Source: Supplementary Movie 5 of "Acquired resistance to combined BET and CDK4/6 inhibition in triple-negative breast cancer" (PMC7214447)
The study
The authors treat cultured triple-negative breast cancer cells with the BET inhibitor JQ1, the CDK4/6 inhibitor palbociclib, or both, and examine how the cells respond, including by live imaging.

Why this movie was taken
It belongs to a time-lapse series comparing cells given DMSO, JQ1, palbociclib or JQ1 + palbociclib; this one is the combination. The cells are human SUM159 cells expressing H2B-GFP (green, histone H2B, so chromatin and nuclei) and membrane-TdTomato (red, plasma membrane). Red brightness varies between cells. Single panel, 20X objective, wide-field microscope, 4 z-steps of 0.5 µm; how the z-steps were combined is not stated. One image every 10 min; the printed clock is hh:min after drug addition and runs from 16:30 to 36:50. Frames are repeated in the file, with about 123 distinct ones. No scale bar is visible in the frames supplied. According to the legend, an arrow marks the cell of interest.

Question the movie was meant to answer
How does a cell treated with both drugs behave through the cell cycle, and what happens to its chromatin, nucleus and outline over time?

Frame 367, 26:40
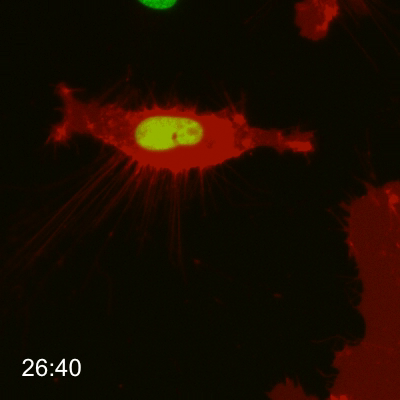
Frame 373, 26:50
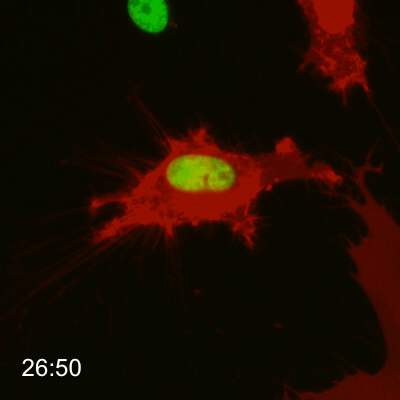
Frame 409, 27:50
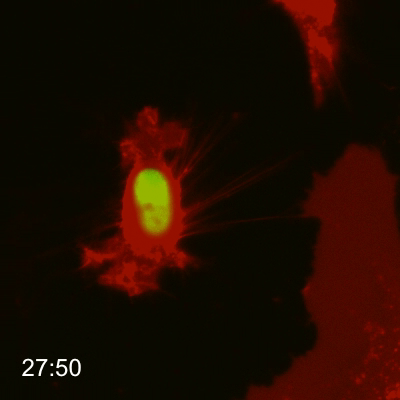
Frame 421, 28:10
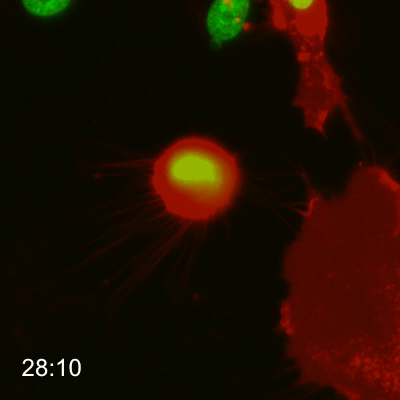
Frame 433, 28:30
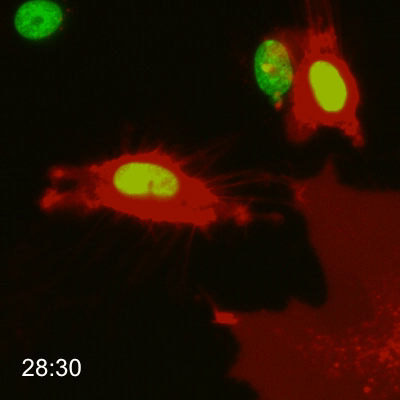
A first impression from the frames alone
The fold in the interphase nucleus may pre-pattern the chromosome clumps of early mitosis. Seen: at 28:40 the nucleus is a larger and a smaller lobe separated by an H2B-poor cleft. At 29:10, after rounding, the condensed chromatin lies as a larger group (two close clumps) and a smaller group across a gap, in the same left-right order. At 29:50 the plate still has a prong and notch on one side. Known: chromosomes keep approximate interphase positions when the envelope breaks down, and a spatially split set can congress late. Inference: the fold may have divided the chromosomes into two territories, slowing congression and giving an uneven plate. This would link a mechanical defect in interphase to a slow, faulty mitosis. One cell, ten-minute sampling and signal saturation make it only a hypothesis.

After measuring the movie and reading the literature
Dented nucleus precedes a horseshoe of chromosomes
In one drug-treated cancer cell a notch in the nucleus lines up with the gap between chromosome clumps seen half an hour later, but the gap closes within about ten minutes and similar arches form in the two singly treated cells that could be scored, so nothing here shows that the fold itself spoils division.

The causal claim, that the interphase fold slows congression and makes mitosis faulty, could not be tested: it needs many cells, a spindle or envelope label and 3D tracking, and the file offers one cell, clipped signal and ten-minute steps.

The pattern itself is partly there. At 28:40 a shallow notch separates a larger left from a smaller right part of the nucleus. At 29:10 a larger and a smaller chromatin group lie in the same order. Notch direction stays within 7 degrees; the smaller side is 35-45% of the area before breakdown and 45% after.

Two details change its meaning. The clumps separate only at the highest threshold; lower down they are one bridged arch. And the arch is brief: a rosette at 29:20, a bar-like plate at 29:30. The prong at 29:50 follows these stages on another side, so it is not shown to be a remnant.

Three cells were caught just after breakdown, and all three show an arch or horseshoe: this one, JQ1 (Movie 2) and palbociclib (Movie 3). The open side matches the measured pre-breakdown dent in two of three; in Movie 3 it matches by eye, while the automatic mask disagrees. The DMSO nucleus is dented in prophase but is already a plate in the next frame, so a control horseshoe is neither shown nor excluded. Movies 4 and 6 could not be scored.

Timing is mixed. The main cell and Movie 2 take about 50-60 and 50 minutes from horseshoe to anaphase, while Movie 3 and the DMSO cell take about 30. Two slower horseshoe cells leave room for the reader's idea; Movie 3 shows that a horseshoe need not mean delay. Movie 2 also had a slight earlier notch, so it is not an unfolded control.

The dent faces the cell centre in the last prophase frames of all three cells where this could be measured, though not at 28:40 in the main cell (54 degrees off). The simplest reading, an inference, is that the early spindle forms on that side and both dent and open arch follow it. Inward nuclear deformation in prophase is reported (PMC10338514, abstract only), and starting chromosome position is known to affect congression (PMC9300461; PMC6634967).

The source paper prints the two-clump frame in Fig. 5e; no discussion of folds was found. What is left as new is a directional match in two of three cells, a small lead.

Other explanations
1. The interphase fold divides chromosomes into territories that persist and slow congression (the reader's idea), about 10%. For: order, side and rough proportion carry over in 1 of 1 cell; the main cell (50-60 min) and Movie 2 (about 50 min, V held 20-30 min) are slower from horseshoe to anaphase than Movie 3 and DMSO (about 30 min each, DMSO counted from its 4:10 prophase). Movie 2 also had a midway H2B-poor mark and slight notch at 34:10-34:30, so it is not a clean unfolded control. Against: arch is bridged; gap closes in about 10 min; Movie 3, with a clear horseshoe, is not slow (1 of 3 horseshoe cells). The needed tests (fold depth against delay over many cells; 3D tracking of both lobes) cannot be run on these files.
2. Short-lived positional memory with no effect on outcome, about 20%; can coexist with the best explanation. For: order preserved for 30 min. Against: no chromosome identity; rotation and 3D overlap unknown.
3. Projection, focus and clipping as the whole account, about 5%. The right lobe blurs at 28:50-29:00 and clipping exaggerates 'clumps', but the notch survives several thresholds.
4. A drug-caused spindle or attachment defect explaining slow mitosis independently of nuclear shape: compatible with the paper, untested here.

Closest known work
Nearest opened: PMC9300461 (passages): interphase chromosome position affects congression time and missegregation; peripheral, polar chromosomes are slower. Same: pre-mitotic position matters. Differs: tracked chromosomes and radial/polar position, not nuclear notches.
PMC6634967 (opened in passages): an actomyosin network on envelope remnants reduces chromosome scatter after breakdown and aids timely congression. Same: nuclear-surface mechanics set early positions. Differs: volume, not lobes.
PMC10338514 (abstract only, a check, not opened): inward nuclear shape fluctuations grow in late G2 and early prophase. Same: dents before breakdown are ordinary. Differs: no horseshoe link in the abstract.
PMC13258745 and PMC9101661 (abstracts only): perinuclear actomyosin and polar chromosomes.
Ring or rosette prometaphase is established knowledge; the original ring paper was not found in the search.
Left as new: only the directional match of dent and horseshoe opening, measured in 2 of 3 cells.

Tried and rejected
Lobe DNA content: rejected because of clipping. Cell-centre direction: failed in Movie 2 from 35:50 on (neighbours merge) and unreliable in Movies 3 and 6 (broken or blurred masks, small offsets). Outline notch depth is only 1 px in the sampled frames between about 22:30 and 27:10, so the outline shows no lasting deep fold then; only the dark spot persists. Deeper outline defects (3-4 px) at 16:30-17:10 and 19:10-19:50 in the same run were not followed up and may be mask effects. Movies 4 and 6 could not be scored for the match. Searches for lobed nuclei and slow congression gave no direct match.

